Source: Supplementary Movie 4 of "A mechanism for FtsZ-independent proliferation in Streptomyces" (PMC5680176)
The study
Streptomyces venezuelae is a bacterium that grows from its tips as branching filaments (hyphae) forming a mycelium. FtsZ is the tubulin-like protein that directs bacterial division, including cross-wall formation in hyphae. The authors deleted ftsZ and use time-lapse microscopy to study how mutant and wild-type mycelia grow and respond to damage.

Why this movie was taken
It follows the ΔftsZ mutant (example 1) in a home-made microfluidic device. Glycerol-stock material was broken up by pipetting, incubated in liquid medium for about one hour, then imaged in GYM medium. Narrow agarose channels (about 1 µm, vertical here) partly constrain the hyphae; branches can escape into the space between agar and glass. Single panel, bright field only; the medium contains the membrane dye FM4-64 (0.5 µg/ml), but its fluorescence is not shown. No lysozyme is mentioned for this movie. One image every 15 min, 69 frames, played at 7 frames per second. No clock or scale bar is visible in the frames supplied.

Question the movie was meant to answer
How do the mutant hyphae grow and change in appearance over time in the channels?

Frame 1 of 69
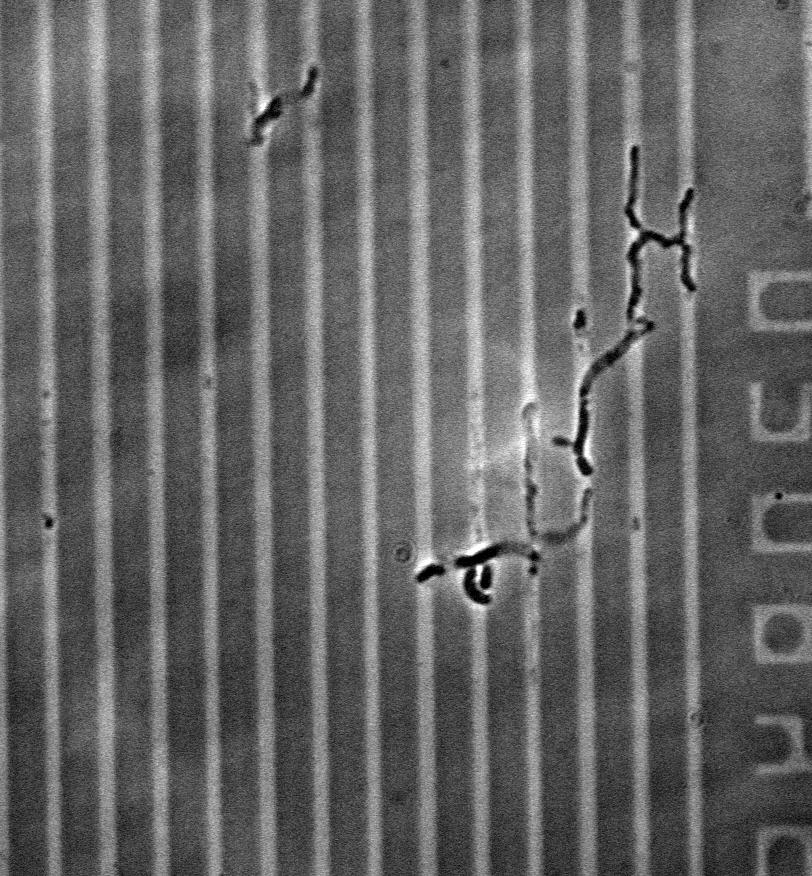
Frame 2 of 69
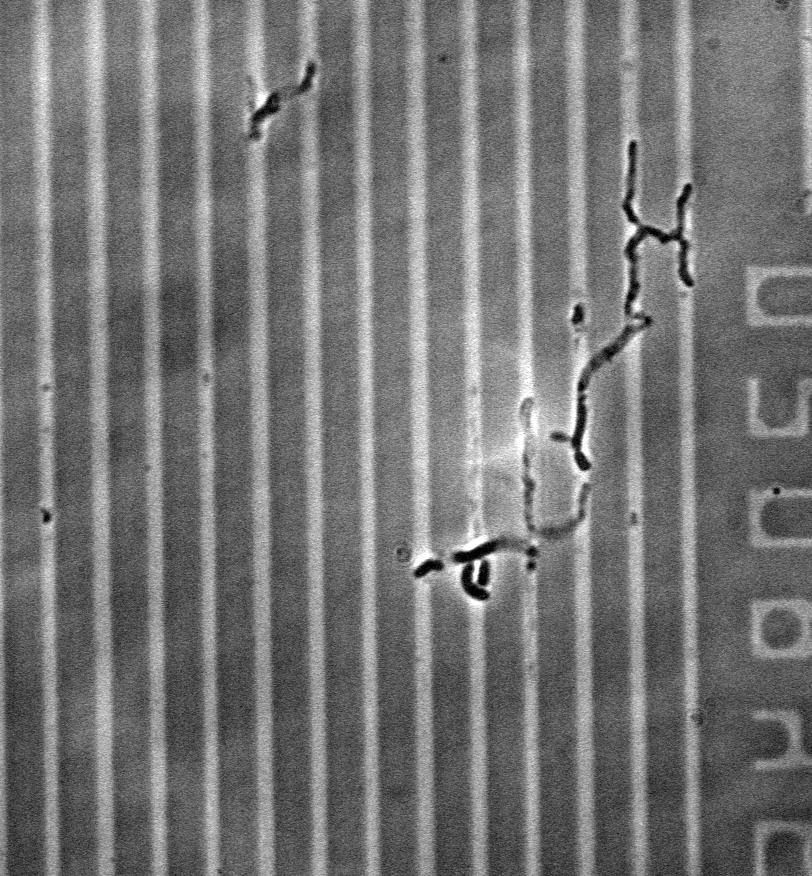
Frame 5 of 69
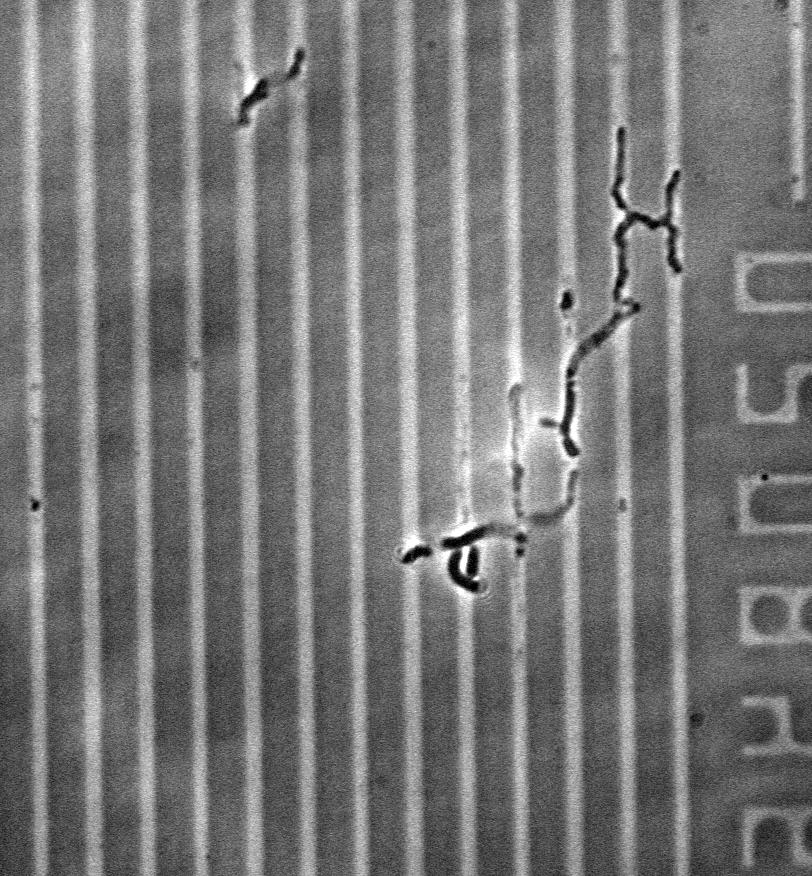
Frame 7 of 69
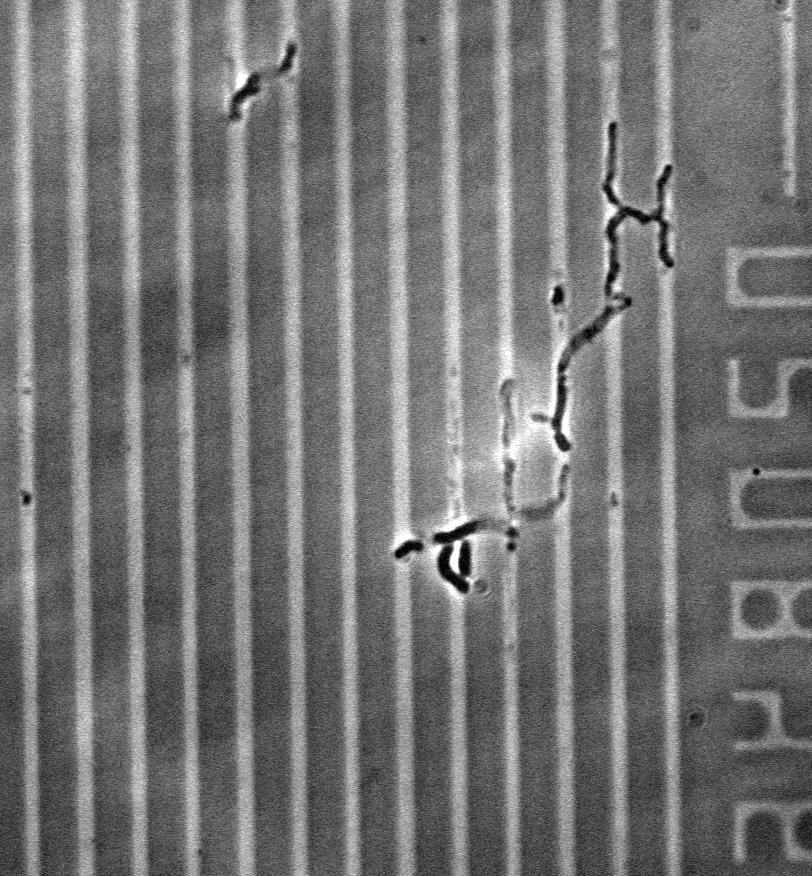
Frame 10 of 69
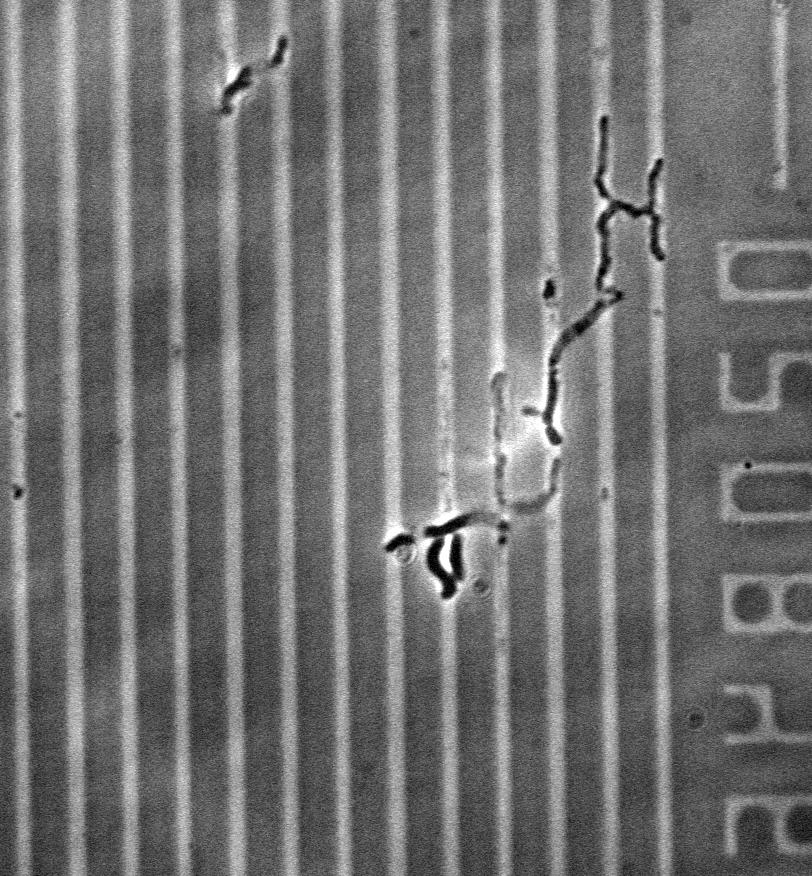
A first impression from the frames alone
Two living branches grow out of a parent that never grows, so their bases must be closed without FtsZ. Seen: the parent and nearby stub keep the same size and density throughout, while both branches beside them elongate and found the mycelium. According to the earlier notes, the FM4-64 view shows parent and stub solidly stained from the start. Known: FtsZ-independent cross-membranes have been reported in S. coelicolor. Inference: a membrane or coagulum plug, reinforced with wall, held turgor for about 11 h at a wound. A seal good enough for growth is surprising in a strain lacking cross-walls.

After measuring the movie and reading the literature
Living branches outgrow their dead-looking parent filament
In one colony of a bacterium that cannot build internal cross-walls, two short living branches touching an apparently dead piece of filament grew into the whole colony, which fits the survival route the source paper already proposes, although closure of their bases was never seen or tested.

First, what is missing. To say that the branch bases are closed one needs cytoplasmic exchange, a viability stain, or a view of the base wall. None exists for this movie, and the damage happened before filming. Closure is therefore inferred, from one colony.

What is seen is clear. A Streptomyces mutant without FtsZ grows from two short branches beside one parent segment. The parent's dark outline is 48 pixels long at frames 4 and 20 and 45 at frame 58, with a dip at frame 32 in the colony's halo. The dark area of the branches rises about fivefold from frame 3 to 28. In the FM4-64 channel the branches have normal thin outlines, while the parent is bright on the left and mottled on the right, like the lysed mutant cells in Supplementary Figure 3b. When the colony pales over frames 53-57 the parent stays dark. It did not share the colony's fate. Yet lysed hyphae here turn pale and the parent never did, so it did not die that way and its death is unproved.

I first took the narrowing of both stems next to the parent as a hint of closure. Figure 3d,e shows the same waist at intact branch sites, so it says nothing about closure.

Whether there are two seals is doubtful. In 6 of 6 measured sectors extension falls to near zero within frames 44-46, while the other colony measured stops about seven frames later. That favours one shared cell. Against it, darkness is later lost unevenly over frames 50-59, and no bridge between the stems is visible. Lineages are uncertain after the hyphae cross.

Of two independent movies opened, Movie 20 shows a branch surviving on a lysing hypha, but it appears to be the example already in Figure 3a. Movie 7 has no dead parent to test.

The source paper calls the unchanging objects in Movie 4 probable dead fragments, shows branch survival in Figure 3a and Supplementary Figure 5b, and draws resealing at the branch base as its model. It does not say that this colony began that way. Papers on S. coelicolor propose FtsZ-independent cross-membranes instead; this movie cannot choose between them. The finding is a real, unremarked example of the paper's own conclusion, with no evidence for a plug or coagulum.

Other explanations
1. One shared compartment: both stems belong to one surviving piece joined behind the parent, so there need not be two seals. For: growth falls to near zero in 6 of 6 measured sectors within frames 44-46; the one other colony measured stops at about frames 51-52, which argues against a run-wide disturbance. Against: no bridge is resolved and the stems remain about 16-20 px apart at the parent; half-loss of darkness later spreads over frames 50-59 and differs between neighbours; lineages are uncertain. About 0.45; compatible with the main explanation.
2. The branches only touch the debris and were never attached (hairpin or separate fragments). For: the contact is hidden; Movie 7 begins from a hooked free fragment. Against: both stems end at the parent and stay there in the early frames. About 0.15.
3. The parent is alive, dormant and continuous with the branches. For: it stays phase-dark. Against: no growth, bright uneven FM4-64, unaffected when the colony lysed. About 0.1.
4. A pre-existing FtsZ-independent cross-membrane closed each base, rather than resealing after damage. Reported in S. coelicolor delta-ftsZ; the source authors see none in intact S. venezuelae hyphae. Supp. Fig. 2b shows a delta-ftsZ colony with some hyphae brightly stained and others not, so uneven fates within a mutant colony do occur. Not separable here; about 0.15, overlapping with the main explanation.

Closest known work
Nearest: PMC5680176 (source, opened). Same strain, same conclusion, with a branch filmed surviving on a lysing hypha (Fig. 3a). What is left as new: only that the colony in Movie 4 itself began as two neighbouring branches on one dead-looking parent after mechanical rather than lysozyme damage, and the one-seal-or-two question.
PMC4909990 (passages opened): FtsZ-independent cross-membranes in S. coelicolor, about one per 7 um in delta-ftsZ, some blocking GFP, proposed to stop bleeding; no branch-base sealing in the passages read.
PMC4990651 (passages opened): permeability barriers about 1 um apart and FtsZ-independent cross-membranes in S. coelicolor; likewise.
PMC8748795 (passages opened): S. venezuelae sepX mutant lacking cross-walls lyses often; no branch resealing in the passages read.

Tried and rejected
Stem narrowing as a sign of closure: measured, then rejected because intact branch sites look the same (Fig. 3d,e).
Lysis timing to separate compartments: half-loss of darkness spreads over frames 50-59, with halo and crossings; cannot assign compartments and does not favour one single event.
Deconvolving FM4-64 to find a bridge: parent too bright, nothing resolved (a check failed on a software argument).
FM4-64 in the two stems near the colony's end: both rise between frames 44 and 51, but the boxes were badly registered by then, so not used.
Run-wide cause of arrest: Movie 7 stops about 7 frames later, assuming similar start times; n = 1 comparison.
Movie 20 as an independent repeat: withdrawn, it matches Fig. 3a.

